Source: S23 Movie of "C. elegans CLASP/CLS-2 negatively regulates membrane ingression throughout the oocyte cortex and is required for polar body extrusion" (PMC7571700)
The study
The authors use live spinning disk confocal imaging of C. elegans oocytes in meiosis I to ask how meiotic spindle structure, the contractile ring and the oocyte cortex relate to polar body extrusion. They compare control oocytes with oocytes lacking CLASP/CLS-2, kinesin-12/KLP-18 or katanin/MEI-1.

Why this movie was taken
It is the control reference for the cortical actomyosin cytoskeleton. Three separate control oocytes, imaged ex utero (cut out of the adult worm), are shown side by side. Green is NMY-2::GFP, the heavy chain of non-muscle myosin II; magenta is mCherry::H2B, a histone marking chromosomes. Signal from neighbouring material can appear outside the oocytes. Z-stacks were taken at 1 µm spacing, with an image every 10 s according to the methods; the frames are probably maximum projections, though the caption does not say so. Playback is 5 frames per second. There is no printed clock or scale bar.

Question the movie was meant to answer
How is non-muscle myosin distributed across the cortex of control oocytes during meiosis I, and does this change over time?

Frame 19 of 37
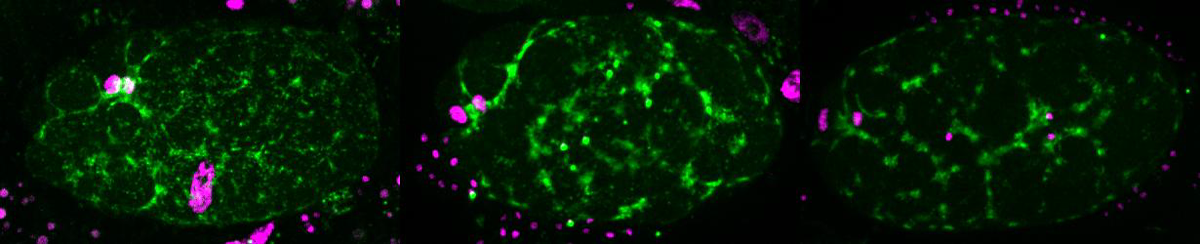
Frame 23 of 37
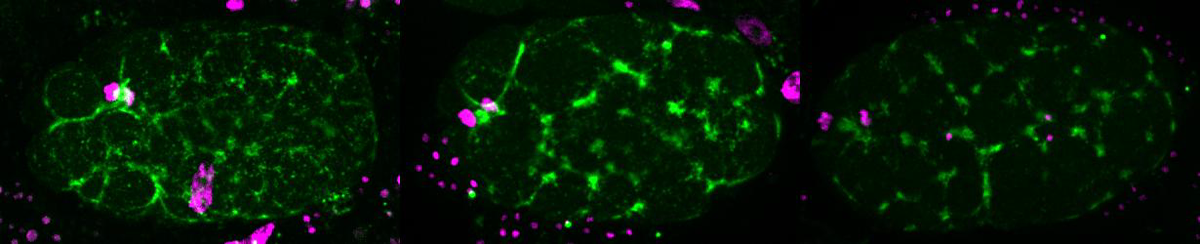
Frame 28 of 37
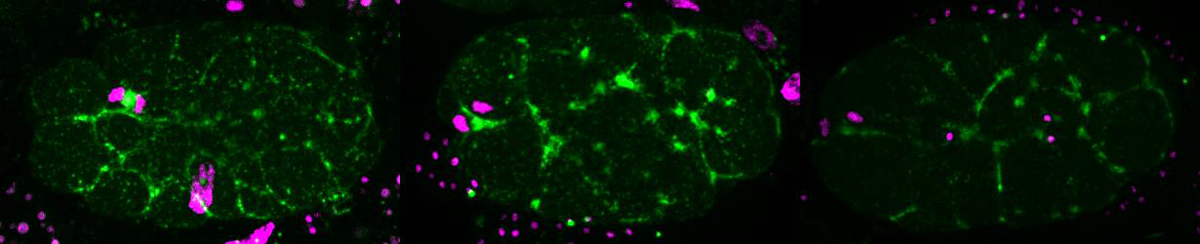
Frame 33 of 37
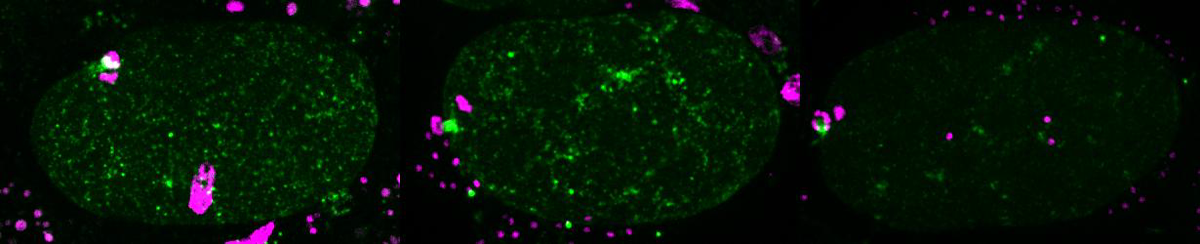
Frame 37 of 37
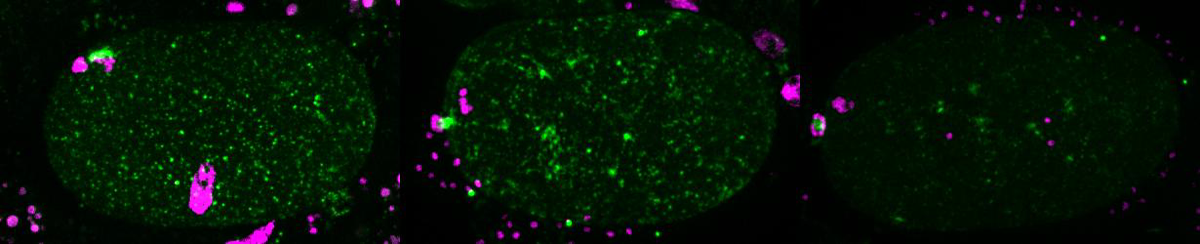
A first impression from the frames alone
The NMY-2 plug leaves the gap between the homolog sets and ends as a cap, with both sets briefly on the same side of it. Seen: in frames 24-31 NMY-2 is a compact mass between the two sets. In frames 32-33 it overlaps the outer set. In frames 34-35 it lies on the surface side of both sets, which touch in projection, and by frame 37 it caps one set while the other lies apart. The middle oocyte keeps its plug between the sets over the same period. Inference: the polar body or oocyte may have rolled, or the ring remnant may be inherited by the polar body or slide off the division plane. Less likely, the ring slipped and the extrusion is regressing. These outcomes differ in whether the division succeeded.

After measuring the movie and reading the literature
Myosin remnant ends beside one chromosome set
In three worm eggs filmed side by side, the myosin plug left by polar body division ended nearer one of the two chromosome sets than the other: clearly the discarded set in two eggs, probably so in the third, where the pair also turned over.

When a worm oocyte divides in meiosis I, a myosin ring closes between two chromosome sets and leaves a compact plug. Does that plug really leave the gap in the left oocyte, and does this mean rolling, retention beside the polar body, or a failing division? Two limits come first: there is no membrane marker, so which set lies outside is inferred, and the one independent control NMY-2 movie, S12, keeps its plug between the sets to the last frame.

The movement itself is real. Through frame 31 the plug sits about midway and at most 2 px off the line between the sets, except at frame 29, where it merges with a furrow. It then overlaps the outer set (156 px at frame 33, none with the inner), and at frames 34-37 lies 8-11 px off the line, ending as a cap on one set (images). Meanwhile the pair turns by about 180 degrees on screen as a large furrow relaxes; that the furrow drives it is untested.

Turning alone is not enough, because a plug centred between two sets stays on their line in every projection. Movie S11 (Fig 4A) is very probably the same oocyte in a rotated view: joint motion fits best at the expected three-frame offset, though on eight frames and with a weak simple correlation. There too the plug ends over one set with the other free.

Which set keeps the plug is inferred. Continuity of the turn says the outer one; shape and position at the oocyte edge say the inner. In 2 of 3 oocytes identity is clear: in the middle one the plug-outer distance falls from 19 to 10 px while plug-inner rises from 15 to 27, and in the right one the plug ends within 1 px of the outer set's centre, where that set looks like a ring. But earlier, at frame 24, the plug was nearer the inner set, and much of the later change is the inner set moving away. S14 Fig is mixed at 0 s.

Regression is unlikely, since two sets stay apart and 93 of 94 controls extrude, but an oocyte with failed segregation also ends with a surface cap. Files s043 and s044 appear swapped relative to their captions (inference).

The paper pictures the end state without discussing it in the passages read. The nearest papers are the polar-body-facing mouse midbody cap and the egg-retained ascidian remnant. This is a modest new case of a known kind; stacks with a membrane marker, followed into meiosis II, would settle it.

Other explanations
A. Same roll, but the capped set is the INNER set: about 18%. For: set shapes, free set at the oocyte edge. Against: steady turn, overlap with the outer set at frames 32-34, the other two oocytes.
B. Ring slips and extrusion regresses: about 8%. For: in s044 left a single chromosome mass stays inside while green moves to its surface side. Against: two sets end 25 px apart, the S11 plug lies over one set, 93 of 94 controls extrude. Not excluded without a membrane marker.
C. Pure rotation with the plug centred between the sets: under 3%, excluded by collinearity.
D. Display artefact, repeated frames or channel bleed: under 3%; no repeated frames, and the rotated view agrees. Projection does weaken any claim that chromatin encloses myosin.

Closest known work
Nearest opened: PMC10654508 (passages). In mouse meiosis I the midbody has a centralspindlin cap bulging toward the polar body. Same: a meiotic midbody asymmetric toward the polar body. Differs: species, marker, and the cap is transient.
PMC7760350 (opened, passages): in ascidians the first polar body's midbody remnant stays with the egg. Same: unequal fate of the remnant. Differs: the opposite side from my favoured reading.
PMC5087666 (opened, keyword search): C. elegans embryonic midbodies are released and phagocytosed; the only polar body passage uses it as a bleaching control.
PMC10569601 (opened, keyword search only): same lab's follow-up; no match for midbody, engulf or rotat.
PMC7571700: source paper, cites an anillin-dependent midbody tube in worm polar body division; that cited paper was not found in the open search.
Left as new: only the measured late position of NMY-2 relative to each set in these three control oocytes.

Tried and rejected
Rotation with the plug always centred: rejected by collinearity. Middle oocyte as a case where the plug stays put: rejected. Repeated frames: none. Oocyte outline to decide which set is outside: inconclusive. Automatic identity tracking in S11 past frame 34: labels swap, not used for identity. First tracker run failed on the middle oocyte from a wrong starting point; corrected in a check. Simple plug x correlation as an identity test for S11: not decisive. Full 3D reconstruction: not attempted, viewing angles unknown.

